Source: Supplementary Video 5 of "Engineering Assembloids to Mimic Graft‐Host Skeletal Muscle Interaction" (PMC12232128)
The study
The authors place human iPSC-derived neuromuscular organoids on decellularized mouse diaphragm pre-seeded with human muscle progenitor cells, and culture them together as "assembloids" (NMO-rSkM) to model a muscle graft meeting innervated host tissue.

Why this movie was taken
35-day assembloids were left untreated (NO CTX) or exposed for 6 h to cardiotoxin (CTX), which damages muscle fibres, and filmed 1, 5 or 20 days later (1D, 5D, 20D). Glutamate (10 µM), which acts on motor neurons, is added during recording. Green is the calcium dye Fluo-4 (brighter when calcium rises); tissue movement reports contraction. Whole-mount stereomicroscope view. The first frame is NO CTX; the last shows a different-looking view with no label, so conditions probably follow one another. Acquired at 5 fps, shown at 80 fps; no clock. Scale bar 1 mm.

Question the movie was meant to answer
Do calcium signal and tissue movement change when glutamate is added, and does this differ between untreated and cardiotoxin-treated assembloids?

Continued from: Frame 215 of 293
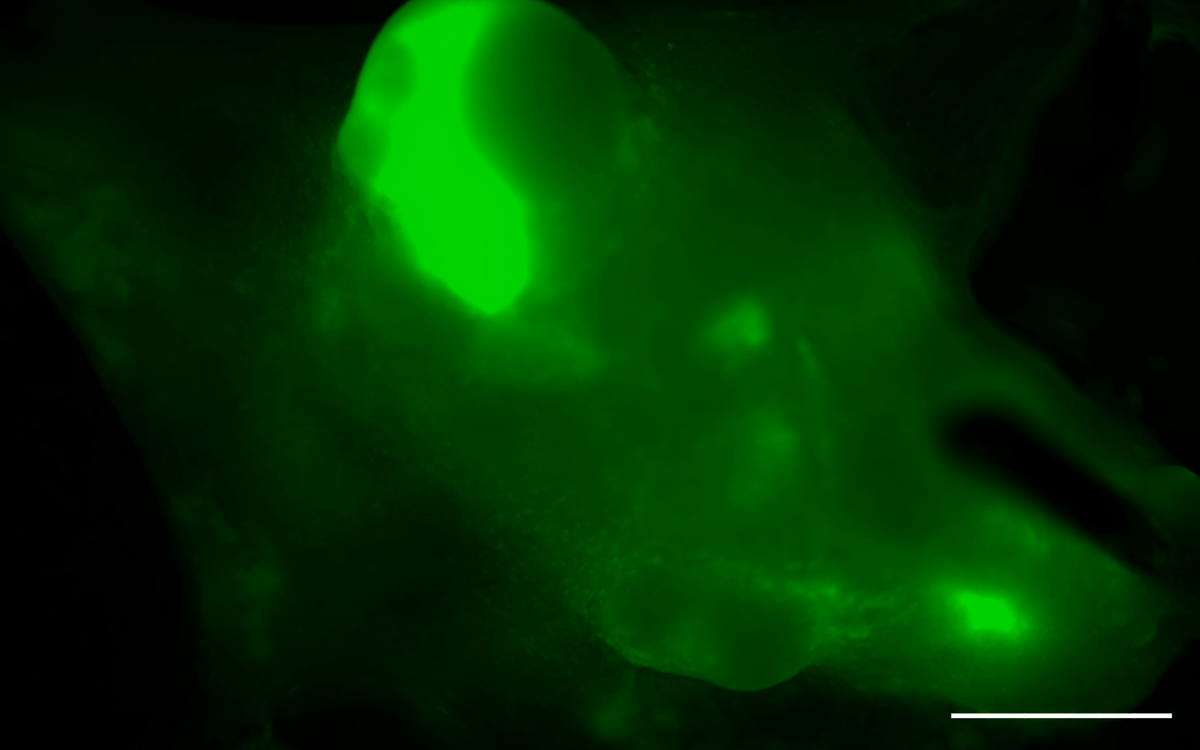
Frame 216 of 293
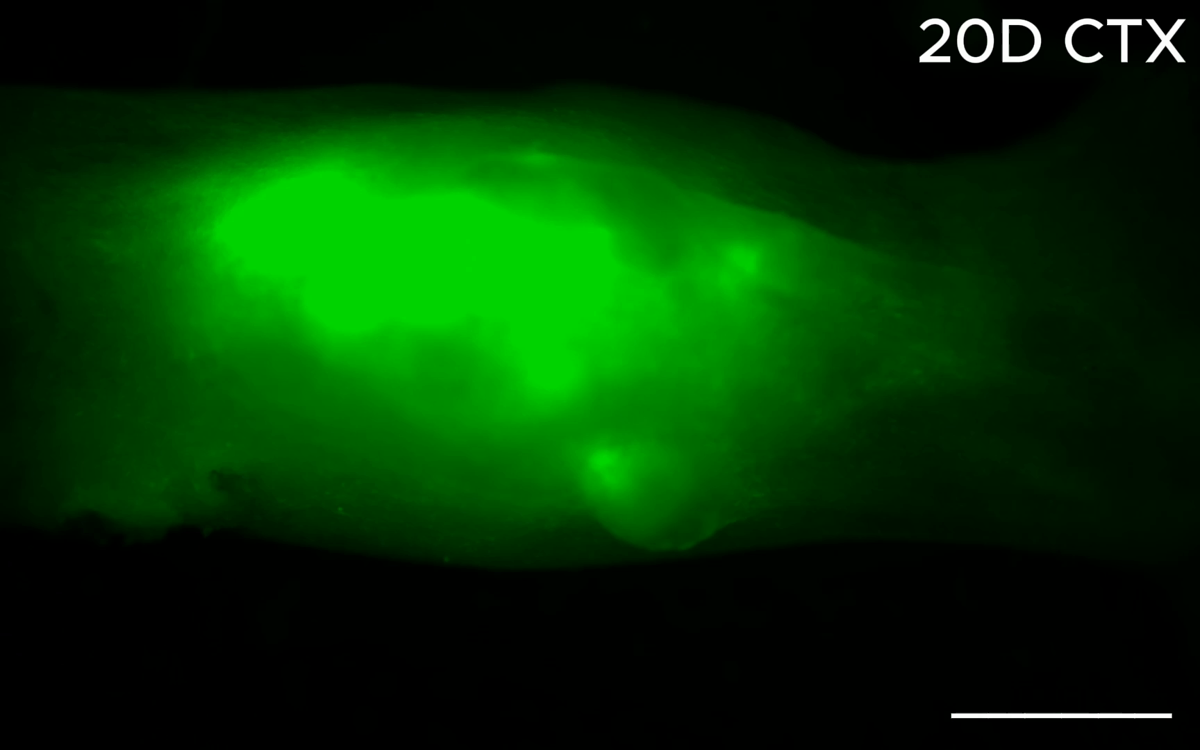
The system is now a fourth assembloid, 20 days after cardiotoxin and before any glutamate label, so its differences from the day-5 tissue are not repair seen in progress. In mouse muscle, three weeks is usually enough for regenerated fibres to mature and for surviving motor axons to re-form junctions on them. Human progenitors mature more slowly and lack the animal's immune support, so reinnervation here is possible rather than expected.

The seeded matrix forms a continuous band around a large, lobed mass, probably organoid tissue settled into or fused with it. Fluo-4 fades gradually from the mass into the band, which could mean cells spreading outward, but out-of-focus glow would look similar. Faint streaks run along the band, perhaps aligned myotubes, or just cells following the matrix's grain. None of this shows function. The mass is saturated, so the band, the small rounded lobe at its edge and any tissue shortening are where returning neuromuscular control could appear.

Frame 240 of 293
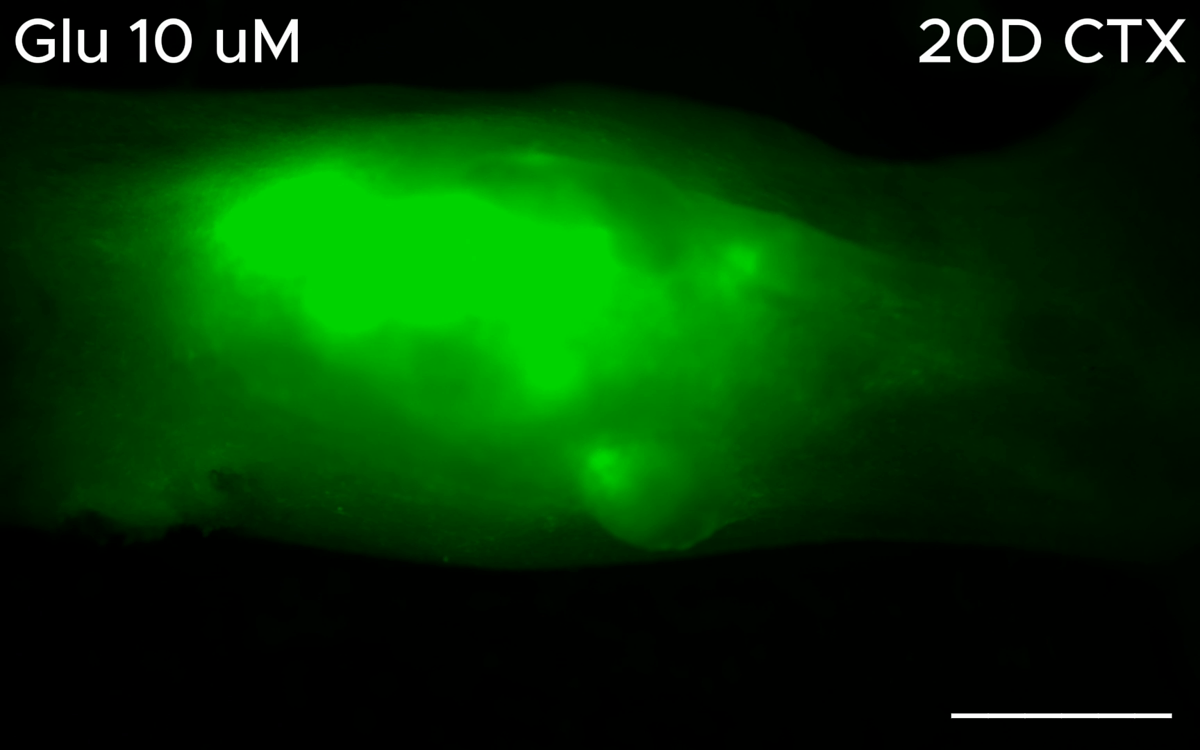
Twenty days after cardiotoxin, the assembloid responds to glutamate. Two frames after the label appears (at least 0.4 s), Fluo-4 jumps within one frame by about 5% in the band on one side of the lobed mass and by 2-4% beneath it and near the small rounded lobe. At the same moment the band on the other side is drawn about 4 µm toward the mass and stays there. The signal in the far band halves over the next several frames, while a small patch near the ragged margin climbs to about 6%. Before this the tissue was quiet.

The broad rise comes without sharpening, so refocusing alone is a poor explanation, and the uneven displacement is not whole-tissue drift. Returning motor neuron drive to rebuilt muscle would produce both. Other human engineered muscle made no measurable force two days after cardiotoxin and regained a little over half of it by day 21 (PMC9745484).

Caution is still needed. The shift does not relax as the signal falls, as if added fluid moved the band, and a shadow drifting over the small bright patch is floating material, not a twitch. Neurons or glia could also supply some of the calcium signal.

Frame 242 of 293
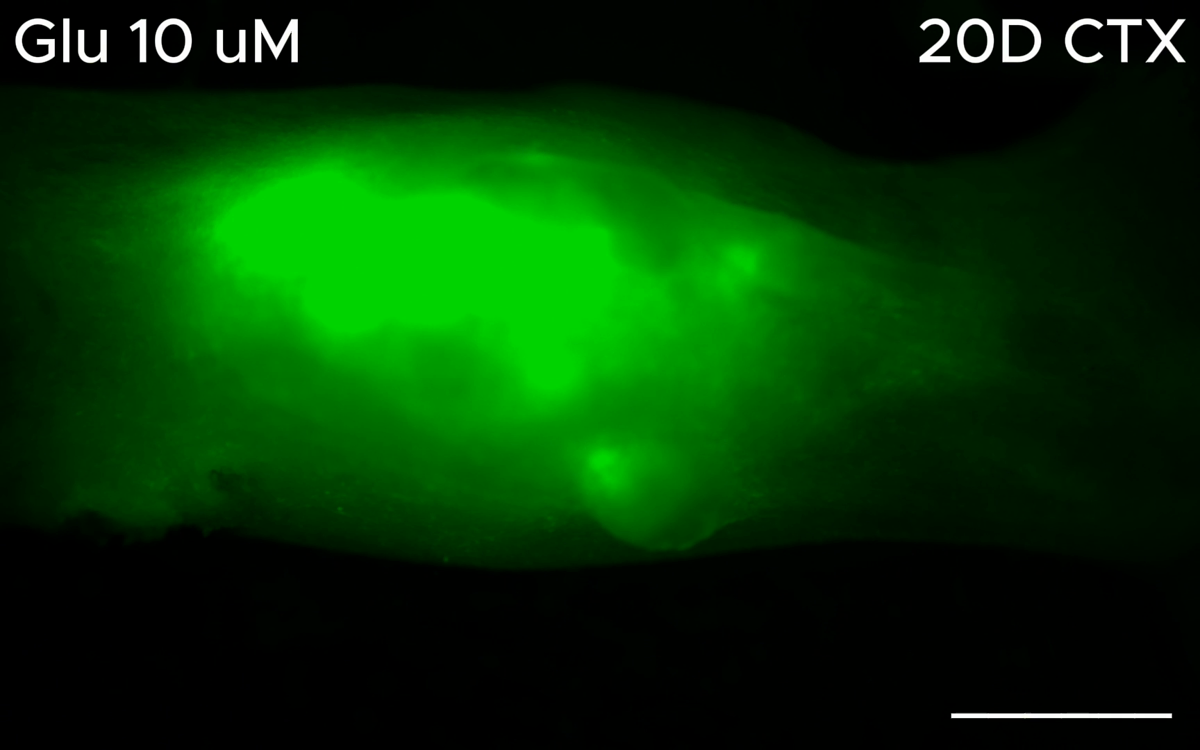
The 20-day assembloid stays in the later part of its glutamate response over these few frames, with no new event. Fluo-4 remains about 1-2% above its starting level in the band beneath the mass and near the small rounded lobe, and about 6% above it in the small patch by the ragged margin. The band beyond the mass keeps the shift it had already taken up. Fine specks in the band, probably single cells, look slightly crisper in between, but they neither move nor brighten, so this is image compression rather than calcium.

A single twitch ends within a fraction of a second in immature human muscle, so a signal that persists this long after glutamate suggests a prolonged calcium elevation or repeated activation too fine to resolve. The views are at least 0.2 s apart, and probably more if the file skips acquired frames, so individual twitches could still be missed. No vigorous, repeated pulling of the lobe or free edge is seen.

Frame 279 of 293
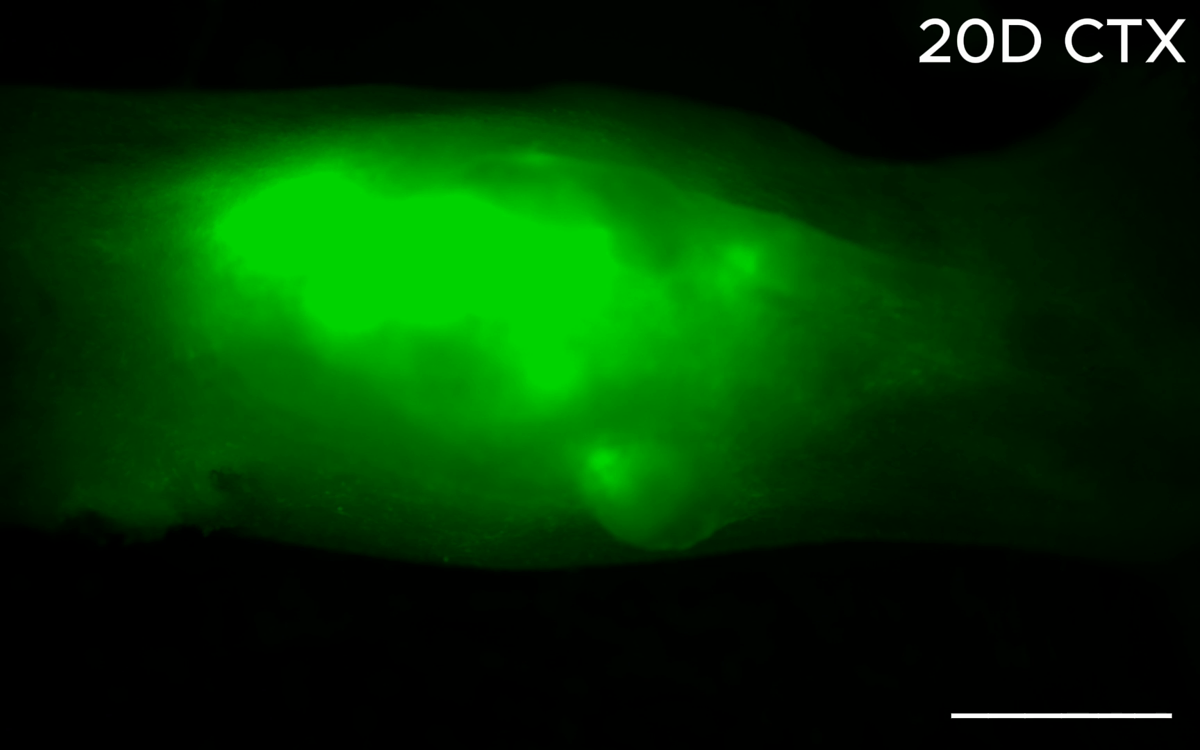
The 20-day assembloid's calcium signal now runs down. Fluo-4 beneath the mass and near the small rounded lobe stays 1-2% above its starting level for some 15-20 frames and then declines, the patch by the ragged margin falls from about 6% to 2%, and the far band drops slightly below its starting level, as slow bleaching would cause. The glutamate label disappears partway through, but nothing shows that the drug was washed out.

The decline takes many seconds and ends at different times in different places, so the tissue did not behave as one synchronous muscle. Regions may differ in how many fibres are innervated, how long their neurons fire, or how quickly glutamate reaches them. Receptor desensitization or exhaustion of firing could end the response while the drug is still present.

The band beyond the mass does not move back, and the lobe and ragged margin are not pulled further. Without relaxation, this displacement is weaker evidence for contraction than the Fluo-4 rise is for calcium. This tissue has probably had about 55 days of culture, so without an untreated assembloid of the same age, maturation cannot be separated from repair.

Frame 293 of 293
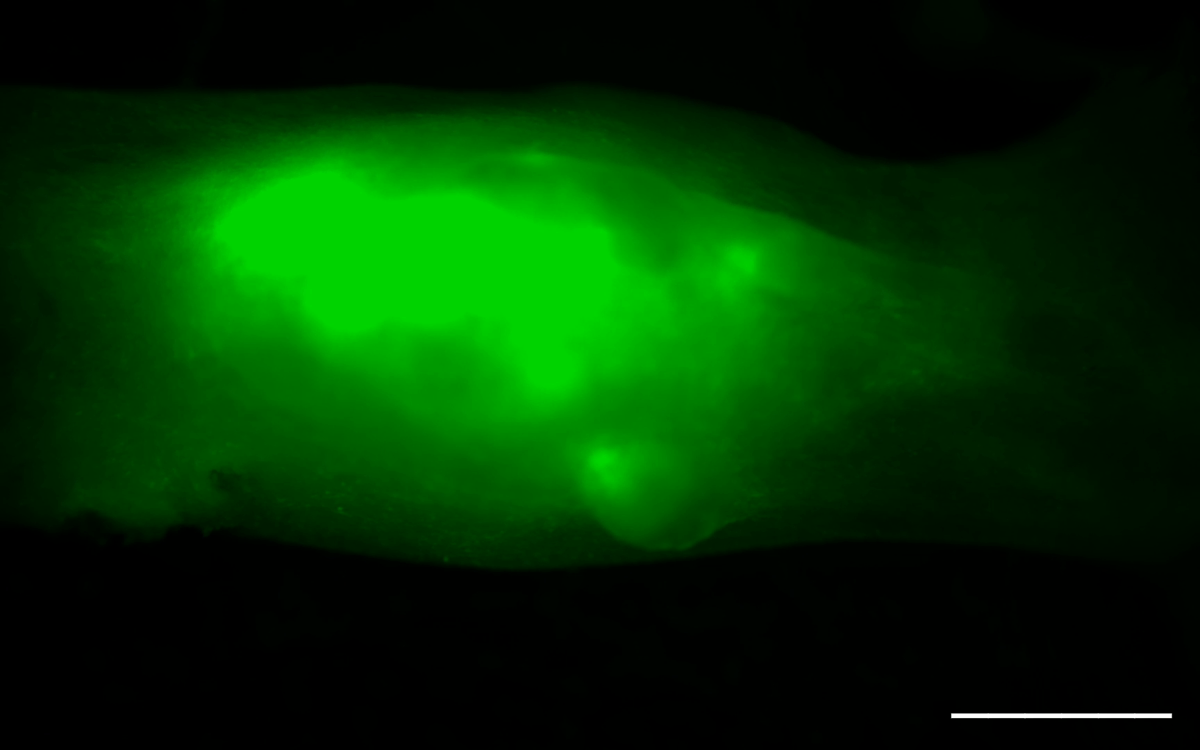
The 20-day assembloid ends close to rest, at least 13 s after the glutamate label appeared. Fluo-4 in the band beneath the mass is back at its starting level and the patch by the ragged margin is within about 1% of it, while the small displacement of the band beyond the mass remains. The band's retained dye suggests that many cells have intact membranes. Recovery to baseline also argues against glutamate causing lasting calcium overload.

Across the movie, Fluo-4 rose after glutamate in the undamaged and 20-day assembloids, in both cases abruptly, locally and with a slow decay. It did not rise at 1 or 5 days. That pattern fits loss of neuromuscular control after cardiotoxin and its partial return by day 20. It rests on one different assembloid per condition, and the movements are only a few micrometres. Labelled muscle calcium, a receptor block in the 20-day tissue, and an untreated assembloid of the same age would show whether rebuilt junctions carry the response.

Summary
In this model, glutamate should excite organoid motor neurons, whose acetylcholine then triggers calcium release and shortening in muscle. The movie shows four different assembloids, at least 14-16 s each (longer if the file skips acquired frames), so it compares conditions rather than following repair.

In the untreated assembloid (frames 1-75), Fluo-4 jumped by about 8% among strands and cells on one side of the sheet at frame 15, nine frames after the label, then decayed almost to baseline by frame 75. Displacement was small, under 2 µm in most places and up to about 9 µm locally.

One day after cardiotoxin (76-143), the sheet was dim and patchy and nothing rose or moved. At five days (144-215), the tissue only dimmed by 1-3% in one step at frame 161, probably an effect of adding fluid. At 20 days (216-293), Fluo-4 jumped by 2-5% in the band around one side of the organoid mass at frame 228, two frames after the label, and the band on the other side shifted about 4 µm toward the mass. The signal decayed over the following seconds; the shift remained.

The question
Yes, calcium signal changes with glutamate, and it differs between conditions. A Fluo-4 rise above 3% appeared in about a sixth of the measurable untreated tissue and a fifth of the 20-day tissue, and nowhere at 1 or 5 days. This fits loss of nerve-to-muscle control after cardiotoxin and partial return by day 20, in line with other human engineered muscle that recovers force over 21 days (PMC9745484). Movement is weaker evidence: it is a few micrometres, does not relax with the signal, and could include displacement by added fluid.

The paper's companion movies help. In another untreated assembloid, BTX treatment removed the glutamate rise, as expected if it needs the junction. Acetylcholine strongly moved the same untreated and 20-day assembloids (locally 25-33 µm), but the 1- and 5-day ones only weakly (under 10 µm). Limits remain: one unpaired assembloid per condition, no age-matched control, saturated organoids, and possible calcium signals in neurons or glia.

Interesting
1. At 5 days, acetylcholine raised Fluo-4 by about 9% in a part of the sheet where glutamate gave none (frames 156-215). Young myotubes may carry acetylcholine receptors before motor axons reach them, or the neurons may not have fired. Calcium imaging of the motor neurons during glutamate, and staining of axons against receptors, would separate these.

2. The glutamate rise is local, and in the untreated and 20-day tissues the regions that brightened most with glutamate did not brighten with acetylcholine in the companion movie. The responding cells may be neurons or glia, or local thickening and focus may add to the signal. The difference in place is clear, its cause is not. A calcium reporter restricted to muscle would test this.

3. At 5 days, bright speckles gather beside the lower mass and extend toward its neighbour (frame 181). Cells may be migrating out of the organoid, or seeded progenitors may survive better near neural trophic factors. Differently labelled organoid and seeded cells, filmed over days, would separate these.

